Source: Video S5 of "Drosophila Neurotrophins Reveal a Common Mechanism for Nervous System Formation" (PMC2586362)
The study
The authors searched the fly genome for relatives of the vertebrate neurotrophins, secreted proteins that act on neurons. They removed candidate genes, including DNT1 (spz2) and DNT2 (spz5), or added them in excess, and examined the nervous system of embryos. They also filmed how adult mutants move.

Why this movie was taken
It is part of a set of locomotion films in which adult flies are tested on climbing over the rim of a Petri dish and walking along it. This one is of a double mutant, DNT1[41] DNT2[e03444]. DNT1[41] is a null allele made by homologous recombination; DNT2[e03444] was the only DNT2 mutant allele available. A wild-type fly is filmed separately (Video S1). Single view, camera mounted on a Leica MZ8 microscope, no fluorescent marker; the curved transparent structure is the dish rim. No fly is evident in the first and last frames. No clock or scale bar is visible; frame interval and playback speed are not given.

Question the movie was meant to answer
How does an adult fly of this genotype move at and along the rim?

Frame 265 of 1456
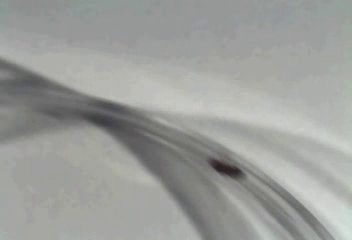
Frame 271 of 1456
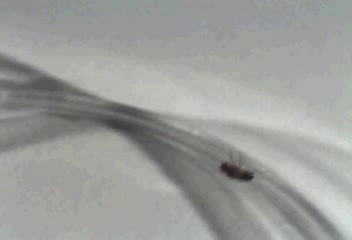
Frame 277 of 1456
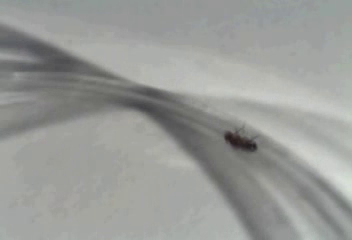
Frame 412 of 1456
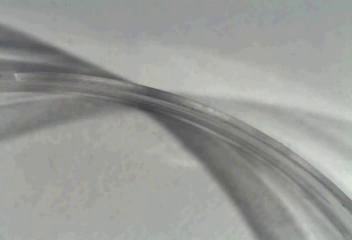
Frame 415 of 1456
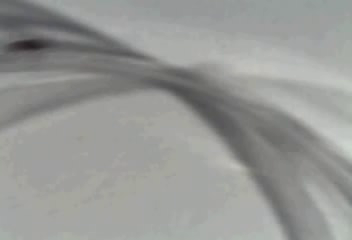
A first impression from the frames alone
The double mutant rocks to and fro across the crest instead of crossing once. Seen: with the dish still, the body swings from the inner side (frame 292, legs reaching up to the edge) to the outer side (frame 333, standing on extended legs). The notes follow it sinking back onto the crest, nearly stalling, and lifting outward again before it walks off. Established: crossing an edge needs left and right legs to bear load on different faces, tuned by load and position feedback. Inference: support from the two sides may be poorly matched or corrected late. Deliberate foothold search on a narrow track is the main alternative. The same animal then holds a steady height on the outer side (458-499), so general weakness or fatigue explains this poorly.

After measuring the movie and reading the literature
Mutant fly rocks across the dish rim
A fly lacking two nerve-growth-factor-like genes tips back and forth while crossing the edge of a dish; the authors had already labelled this film "wobbles", and the normal fly in their control film never crosses the edge, so whether the mutations cause it cannot be told.

The test this finding needs most is missing. The wild-type film shows one steady pass, but on one side of the rim; that fly never crosses. So nothing here can show that the rocking is caused by the mutations.

The rocking itself is real. With the dish motionless, the fly starts 22 pixels inside the rim edge, swings to 5.6 outside at frame 301, sinks to 5.3 inside and almost stalls for nine frames, lifts to 10.6 outside at 334, and returns to 5.6 inside by 361. Its body is 36 pixels long. It rolls between a side view on extended legs and a back view on the crest. The reader missed the last return.

Counting two or more reversals of 6 pixels as rocking, this fly rocks in 2 of 2 still-camera crest passes and 1 of 4 passes along one face. The S8 fly, the other double-mutant genotype, rocks in 3 of 3 crest passes, or 2 of 3 at 9 pixels, and 0 of 2 face passes. Only two of these five crest passes carry the body centre over the edge line more than once; the rest swing mostly on the inner side. Some late S8 swings coincide with changes in the tracked area.

Two results go against a general mutant trait. S6 and S2, both double mutants, do not rock in 2 of 2 crossings each, although they cross partly or wholly head-first. The claim therefore covers two flies, not the genotype.

The cause is untested. Legs are not resolved, one camera cannot separate roll from sideways shift, and there is no clock. Mismatched or late support from the two sides is possible, as are ordinary crest walking, foothold search, and faulty motor wiring. Figure 9 shows misrouted motor axons in mutant embryos, while Figure S6 reports no embryonic muscle defects in either single mutant; neither examines adult legs.

The paper already names the behaviour: Video S5 is titled as a double mutant that "Wobbles", S8 likewise, and the Results list wobbling as a defect. Among other papers I opened, the nearest shows wobblier body placement on flat ground when leg sensation is blocked (PMC3545443). What remains is a measurement and a hint, in two flies, that rocking belongs mostly to the crest. Table S4 and Text S1 were unavailable.

Verdict: a confirmed observation, already in the source paper, with its cause open. Filming wild-type flies along the crest and counting swings per pass would settle the first question.

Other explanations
1. Ordinary crest walking: feet on two faces set at an angle swing any fly's centroid in this view. For: crest passes rock more than face passes; no wild-type crest pass exists. Against: the authors state wild type does this without difficulty, without measurement. About 0.4. 
2. Deliberate foothold search or choosing a face. For: stall at f313-322; repeated side changes. Against: no probing leg resolved, so untested. About 0.2, overlapping rival 1. 
3. Motor wiring, muscle or synapse. For: motor axons misroute in DNT1 DNT2 mutant embryos (Figure 9); authors suggest targeting, muscle or synapse. Against: embryonic muscle defects 0 of 15 (DNT1) and 0 of 8 (DNT2) (Figure S6); embryos say little about adult legs. About 0.2. 
4. Dish or camera motion, or tracking. Excluded for f283-370; below 0.02. Some late S8 swings (f667-691) coincide with changes in mask area, so their exact size is uncertain.

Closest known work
Nearest: PMC2586362 (opened, source): same film, same behaviour, named as wobbling. Left over: the offset trace, the extra return and the crest-versus-face contrast in two flies. 
PMC3545443 (opened): flies with leg sensory feedback blocked keep a tripod gait but have wobblier body placement; flat ground, different genotype. 
PMC8209334 (opened): side mutants with misrouted leg motor axons walk without coordination and climb less; no rim test. 
PMC3790821 (opened at matched passages): DNT1, DNT2 and Spz at the larval neuromuscular junction; no adult rim walking in those passages. 
PMC4891706 (not opened, abstract opening): gap climbing in flies.

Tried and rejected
Dish motion as cause. S1 as a direct control (never crosses); its one listed turning point follows three frames in which the tracker held the shadow. First S8 trackers missed part of pass 1 and caught reflections (an apparent +24 px excursion in pass 2 disappears in a check, range -1.5 to +9.9). My earlier wording that S8 simply rocks across the crest on its leftward passes was too broad: pass 3 stays on the inner side (-22 to -1) and pass 5, rightward, rocks weakly (-10 to +4). Main-film turning points after f1243 are not used (rim-fit inliers 0.78). Real-time swing rate not computed (no clock, repeated frames).

